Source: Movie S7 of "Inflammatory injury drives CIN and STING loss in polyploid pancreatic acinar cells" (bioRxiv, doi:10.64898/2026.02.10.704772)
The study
The authors use mouse pancreatitis and 3D organoids grown from primary, untransformed mouse acinar cells (mADOs) to study how acinar cells, many of which have two nuclei or extra DNA, behave during regeneration. In culture these cells change from an acinar to a duct-like state.

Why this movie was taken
It belongs to the part of the study on the fate of cells carrying a micronucleus (a small DNA body separate from the main nucleus). It shows an mADO at day 13 of culture from an H2B-mCherry mouse; no drug treatment is stated. Single panel, grey: histone H2B-mCherry, which labels chromatin in all cells. Cell borders are not labelled. Each frame is a maximum intensity projection of a z-stack (2 µm steps in the methods), apparently from the confocal microscope. Frames are 10 min apart; the printed clock, read as h:min, runs from 00:00 to 22:30. Scale bar 20 µm. No label in the two frames seen marks the cell of interest.

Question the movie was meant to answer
What happens over time to a cell with a micronucleus, and to the micronucleus itself?

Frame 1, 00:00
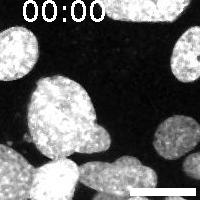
This organoid is an epithelium grown from pancreatic acinar cells, which are secretory cells that often carry two nuclei or extra genome copies. By day 13 in culture they are expected to have shifted toward a duct-like, proliferative state. H2B-mCherry is built into nucleosomes, so it reports the amount and packing of chromatin. In other systems, a chromosome or fragment left behind at mitosis can acquire its own envelope and become a micronucleus. That envelope is often fragile, and the DNA may persist, be damaged or degraded, or rejoin the main nucleus at a later division. The movie asks which of these fates follows, and whether the cell survives and divides.

The cells are nearly all in interphase, with mottled chromatin inside smooth-edged nuclei and no mitotic figure. One nucleus, about 20 by 25 µm against roughly 13 µm for a dimmer neighbour, probably holds extra genome copies, although projected area cannot measure ploidy. The dimmer lobe at its side could be a nuclear bulge, a large micronucleus or a second nucleus overlapping in projection. Faint chromatin bodies of about 2–3 µm on its opposite flank are micronucleus candidates, but debris is possible, and without labelled borders their owner is uncertain. A compact, very bright nucleus touching it may hold denser chromatin or overlap another.

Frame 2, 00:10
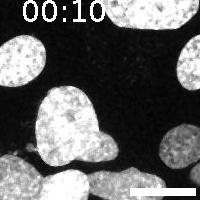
The organoid's cells stay in interphase, as expected over ten minutes: chromatin remains mottled within smooth nuclear outlines, and no nucleus condenses or breaks down. All the nuclei shift together by about 3–4 µm, so this is movement of the whole organoid or of the stage, not migration of single cells.

The faint chromatin body on the flank of the large nucleus travels with it and now stands out as a rounded body of 2–3 µm, with a small brighter piece between it and the nuclear edge. Persisting in place favours a micronucleus over loose debris, but projection cannot show whether the two are physically joined. The dimmer lobe on the other side also persists, so it is still either a bulge or an overlapping second nucleus. The H2B-poor patch inside the large nucleus is probably a nucleolus.

A narrow gap now separates the large nucleus from the very bright one, so their earlier contact was only abutment or overlap, not a chromatin connection.

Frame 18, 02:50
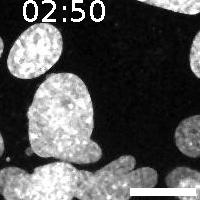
The organoid's cells remain in interphase, but their nuclei are rearranging. The large nucleus and the oval one beside it come closer, while others move away, so whole-organoid or stage drift is no longer enough; cells probably shift within the epithelium and carry or squeeze their nuclei.

The faint chromatin body beside the large nucleus persists at its edge and keeps a dimmer centre, with no sign of stably rejoining it. The small brighter piece stays pressed against the faint body until about 01:20. From 01:40 a compact body lies about 3 µm away, and by 02:50 it is about 7 µm off. It is probably the same piece moving away, although one unclear frame breaks the track. Both could be micronuclei, but their owner is still uncertain.

The side lobe protrudes less, suggesting a second nucleus sliding across the large one, or a bulge retracting. Below, finger-like lobes emerge from the neighbouring chromatin mass: either nuclear deformation or overlapping nuclei separating. The formerly very bright nucleus now shows mottled chromatin, but its signal was first clipped at the display ceiling and other nuclei dim slightly too, so this need not mean decondensation.

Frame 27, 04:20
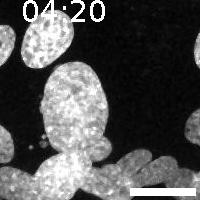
The organoid's cells stay in interphase, and the micronucleus candidates neither rejoin the large nucleus nor disappear. The faint, dim-centred body of 2–3 µm follows that nucleus through about 5 µm of displacement, while the separate compact body closes to about 4 µm from it. Moving together strengthens the case that they share one cell, probably carried by its cytoplasm, although unlabelled borders leave this unproven. From about 03:40 a second small bright body appears beside the faint one, on the nuclear flank, so three bodies are visible at 04:20. The compact body is still separate, and it is the better candidate for the piece seen at 00:10. The new one could therefore have emerged from overlap with the nucleus or have been shed from it; projection cannot tell.

A tiny bump on the same flank persists throughout, either a nuclear bleb or another small body pressed against the envelope.

The side lobe now shows a rounder outline of its own, favouring an overlapping second nucleus over a retracting bulge. The finger-like lobes below lengthen and separate along a deepening cleft, so they look more like elongated nuclei sliding past one another as the epithelium rearranges.

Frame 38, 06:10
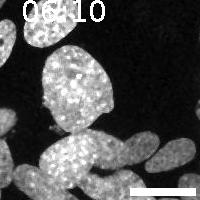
The epithelium keeps rearranging, and its crowded nuclei come apart. The dimmer side lobe slides off the large nucleus and now lies beside the bright nucleus below as a long oval. It was therefore an overlapping second nucleus, not a bulge or large micronucleus, although whether the two share a binucleate cell is unknown. The finger-like lobes also resolve into separate elongated nuclei.

The faint body travels about 5 µm with the large nucleus and ends close to its lower flank, further supporting a shared cell. It blurs against the nuclear edge around 05:00–05:30 and stands clear again by 05:40–05:50, so there is no sign of reincorporation. Of the two small compact bodies, only one can be told apart from 04:40, and it too is hidden for part of the overlap. Which of the two it is, and whether the other merged, left focus or lies over a nucleus, cannot be decided. The flank bump stays attached.

As the overlap clears, the large nucleus shows a small angular shoulder, perhaps a local deformation. Its bright foci, probably chromocentres (clustered pericentromeric heterochromatin), sharpen by 06:10. Early condensation is possible, but the nucleus below sharpens too, so reduced overlap or better focus could explain it; the smooth outline and remaining nucleolus-like patch still fit interphase.

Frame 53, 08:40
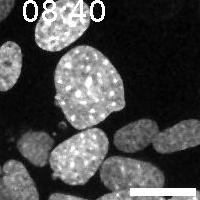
The large nucleus is reorganising its chromatin: by 08:40 its chromocentres are fewer-looking, discrete foci on a more even background, and the nucleolus-like patch is hard to find. The bright nucleus below changes similarly, while the one above stays mottled, so a focus change alone is less likely. This could be an approach to mitosis, but the outline remains intact, no chromosome threads are visible, and hours of gradual change are slow for prophase. Reduced overlap or nuclear rotation could also contribute.

The bright nucleus also keeps pace with the large one, so they may share a binucleate cell, whose nuclei often cycle together. The former overlapping oval moves roughly 10 µm away from both, making it a less likely partner.

The faint, dim-centred micronucleus candidate persists, separate from the large nucleus. The compact body now lies beside an incoming dim nucleus, so its owner is less certain. The flank bump remains attached, and the bright nucleus shows a small bleb of its own.

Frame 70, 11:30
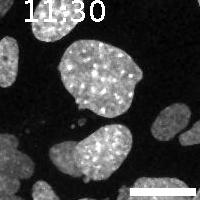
The large nucleus stays in interphase and turns inside its cell. Its angular shoulder and flank bump shift the same way around its centre by roughly 30–40°, so this is mostly rotation of the whole nucleus. In other cells, microtubule motors and actin forces turn nuclei this way. The shoulder also sharpens into a point, so the envelope is deforming locally too. The discrete chromocentres persist for almost three hours without condensation, so the earlier suggestion of approaching mitosis now looks unlikely.

The faint body and the compact one move together by about 6 µm and stay 3–4 µm apart, while the dim nucleus slides against the bright one without them. That weakens its claim to the compact body and favours one shared cytoplasm. The faint body nearly touches the flank bump around 10:00, then separates, so it has not rejoined the nucleus.

The bright nucleus keeps following the large one, although a gap opens between them; a binucleate cell remains plausible but unproven.

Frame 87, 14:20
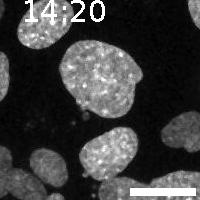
The large nucleus reorganises its chromatin again, and this time the bright nucleus below does not follow. Its discrete chromocentres persist until about 13:10, then soften gradually: by 14:20 the foci stand out less and the background is coarser and streakier. The bright nucleus looks slightly coarser in single frames but keeps its separate foci. This could be early condensation toward mitosis, so I dismissed that possibility too firmly at 11:30. But the outline remains intact and no chromosomes are resolved, and chromocentres that weaken rather than grow fit replication-linked remodelling as well; changed focus could contribute. The lack of matched change gives no support for a shared binucleate cell.

The large nucleus has largely stopped rotating: its shoulder and flank bump only waver about their positions. The dim nucleus separates from the bright one after 13:00, so their contact was only transient overlap or abutment between probably separate cells.

The faint micronucleus candidate persists and moves to within about 1 µm of the flank bump, while the compact body, now dimmer, lags about 4 µm from it. A rim of separation is still visible, so proximity is not yet reincorporation.

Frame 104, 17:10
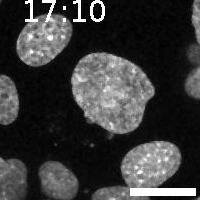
The large nucleus rocks inside its cell, and this tests what its chromatin bodies are attached to. Its shoulder and flank bump turn together by roughly 15–20° until about 15:30, then swing back by 17:10, so the nucleus is probably being pulled by shifting cytoskeletal forces.

The faint micronucleus candidate touches the bump from about 14:30, and by 15:20 the two look like one short stalk. As the nucleus turns back they part by 16:00, leaving the faint body against the nuclear edge about 7–8 µm from the bump at 17:10. It was therefore not firmly tethered there and has probably stayed a separate cytoplasmic body, although at 17:10 overlap with the edge hides whether it touches the nucleus. The compact body persists and brightens again, so its earlier dimming was probably focus.

The large nucleus goes on losing distinct chromocentres and becomes evenly streaky, while the bright nucleus keeps its own. That makes a general focus or bleaching effect unlikely and points to a change within this one nucleus. The bright nucleus also moves about 13 µm against the large nucleus's 5–6 µm, which weakens the shared-cell idea further. Neither nucleus enters mitosis.

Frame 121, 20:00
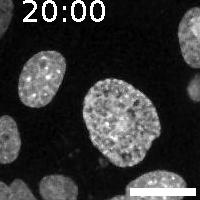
The large nucleus is probably entering mitosis. Its chromatin stays streaky until about 19:40, turns granular at 19:50, and by 20:00 has resolved into coarse, bright granules and short strands with dark gaps, as expected when condensin compacts chromosomes in prophase. Nuclei nearby keep discrete chromocentres on an even background, so focus alone is an unlikely cause. The outline is still sharp, so the envelope has probably not broken down. The flank bump becomes hard to see from about 19:30, while the angular shoulder remains.

The bright nucleus below does not condense in step. Nuclei of a binucleate cell usually enter mitosis together, so a shared cell now looks unlikely.

Both chromatin bodies reach this stage. The faint, dim-centred one stays against the nuclear edge, and the compact one keeps 3–4 µm from it in nearly every frame to 19:50, as the large nucleus moves about 9 µm. Such close co-movement is strong, though still indirect, evidence that both lie in this cell's cytoplasm. At 20:00 the compact body is not resolved, perhaps overlapping the faint one. Neither condenses visibly yet. They have therefore probably persisted as micronuclei to the threshold of mitosis; only envelope breakdown would let their DNA mix with the main chromosomes.

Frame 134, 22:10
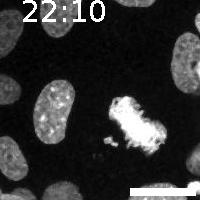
The large nucleus's cell enters mitosis, confirming the earlier prophase call. Chromosome threads sharpen at 20:20, and by 20:30 the smooth outline has given way to a ragged cluster, so the envelope has probably broken down. By 21:30 the spindle, unlabelled here, has gathered most chromosomes into a plate. At about 20 µm long it fits extra genome copies, though ploidy is not measured.

Both micronucleus candidates stand clear of the chromosomes at 20:20. At 20:30 they touch, and by 20:40 they form one compact, brighter rod carrying roughly their summed signal. The micronuclear chromatin has therefore probably condensed with the mitotic cytoplasm and clumped. The rod stays off the plate through 22:00, drifting to within a few micrometres of its end, and at 22:10 is probably hidden by the widened plate.

A second, brighter error develops beside it. Chromatin projects from one side of the plate from 21:00, giving it a Y or triangular shape, and by 22:00 a two-part body has separated toward the pole. It holds at least four times the rod's signal, so it is probably misaligned main chromosomes rather than the micronucleus; poor attachment or a briefly extra spindle pole could hold it there. The broader plate at 22:10 could mean tilting or the start of separation.

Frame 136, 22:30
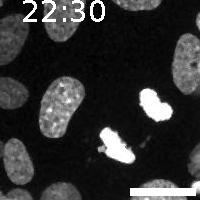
The large nucleus's cell enters anaphase: by 22:20 the spindle has split its chromosomes into two sets about 13 µm apart, and by 22:30 they are about 17 µm apart, smoother and more compact. Only two similar-sized sets are visible, so this probable polyploid divides in a bipolar way. Anaphase comes about 110 minutes after the nuclear outline was lost and with chromatin still off the plate, so any checkpoint signal from it did not hold the cell.

One daughter set moves up against the bright off-plate body, which stays on its poleward flank and will probably go to that daughter, either within its nucleus or as a micronucleus. If these are unsegregated chromosomes, they would leave the daughters unequal.

A faint strand trails between the sets at 22:20, joined to the end of one, and lies there in two pieces at 22:30. It appears about 4 µm from where the rod was last seen at the plate's end and has a similar total H2B signal, so the micronuclear chromatin is its most likely source; an acentric fragment or bridge remnant remains possible. In cultured RPE-1 cells, micronucleus-derived chromatids mostly misalign and missegregate, without prolonging mitosis (PMC6051344). The movie ends before cytokinesis or envelope reassembly can be judged, so whether this chromatin forms a micronucleus again stays open.

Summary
This acinar-derived epithelium remodels continuously while one cell with a large nucleus, probably polyploid, progresses to mitosis carrying probable micronuclei. H2B-mCherry reports chromatin, so cytoplasm, envelope and spindle are inferred. Until about 06:10, crowded nuclei slide apart, showing that the large nucleus's "lobe" was an overlapping neighbour. A faint, dim-centred body and a compact one travel with the large nucleus, suggesting shared cytoplasm. That nucleus turns by about 30° (08:40–11:30) and rocks back and forth (14:20–17:10), probably pulled by cytoskeletal forces, and its chromocentres fade into a streaky texture after 13:10. Chromosomes condense at 19:50–20:20, and the smooth outline is lost by 20:30, when the envelope has probably broken down. The two bodies then form one condensed rod beside the chromosomes. Most chromosomes gather into a plate by 21:30, but a brighter group projects from it and separates by 22:00. Anaphase gives two similar-sized sets by 22:20, about 17 µm apart at 22:30, with the bright group on the poleward side of one set and a faint strand between them. The movie ends before cytokinesis or nuclear reformation can be judged.

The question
Partly. The cell that probably owns the micronuclei survives more than 20 hours and enters a bipolar division, so carrying them did not prevent mitosis here. The faint micronucleus repeatedly meets the large nucleus's edge or bump but never stably merges in interphase. It and the compact body are still separate at 20:20, become one rod by 20:40, and stay off the plate through 22:00. The strand at 22:20 lies near the rod's last position and carries similar signal, so the micronuclear chromatin probably lags in anaphase. The brighter poleward body holds at least four times the rod's signal and comes from the plate, so it is probably a second error involving main chromosomes. The link from rod to strand crosses one frame of overlap, and unlabelled borders leave ownership unproven. Overlap before 06:10 also leaves the compact body's earlier identity uncertain. The final fate (a new micronucleus, reincorporation or loss) is unseen.

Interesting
1. Anaphase begins with chromatin still off the plate, about 110 minutes after the outline is lost. In RPE-1 cells, misaligned micronucleus-derived chromatids recruit little Mad1 and do not lengthen mitosis (PMC6051344), which could explain the rod's failure to stop division. The brighter body probably needs another explanation, such as a checkpoint that gives way. The off-plate chromatin is clear; its cause is uncertain. Image centromeres, Mad1 and tubulin live; tubulin would also show whether the plate's Y shape marks a transient extra pole.

2. The large nucleus rocks while keeping its angular shoulder and flank bump; the bump fades as prophase nears, but the shoulder persists into it. Cytoskeletal pulling on a locally weak lamina could explain both. The movement is fairly certain, the mechanism a guess. Label lamin and microtubules, then inhibit dynein or disrupt LINC complexes, which couple the nucleus to the cytoskeleton.

3. Chromocentres blend into streaky chromatin over several hours, starting about seven hours before prophase, while the bright neighbour keeps its foci and does not divide. This could mark S phase or G2. Confidence is moderate that the change is specific to this nucleus and low for its cause. Pair H2B with a PCNA or FUCCI cell-cycle reporter; PCNA could also show whether the micronucleus replicates in step.

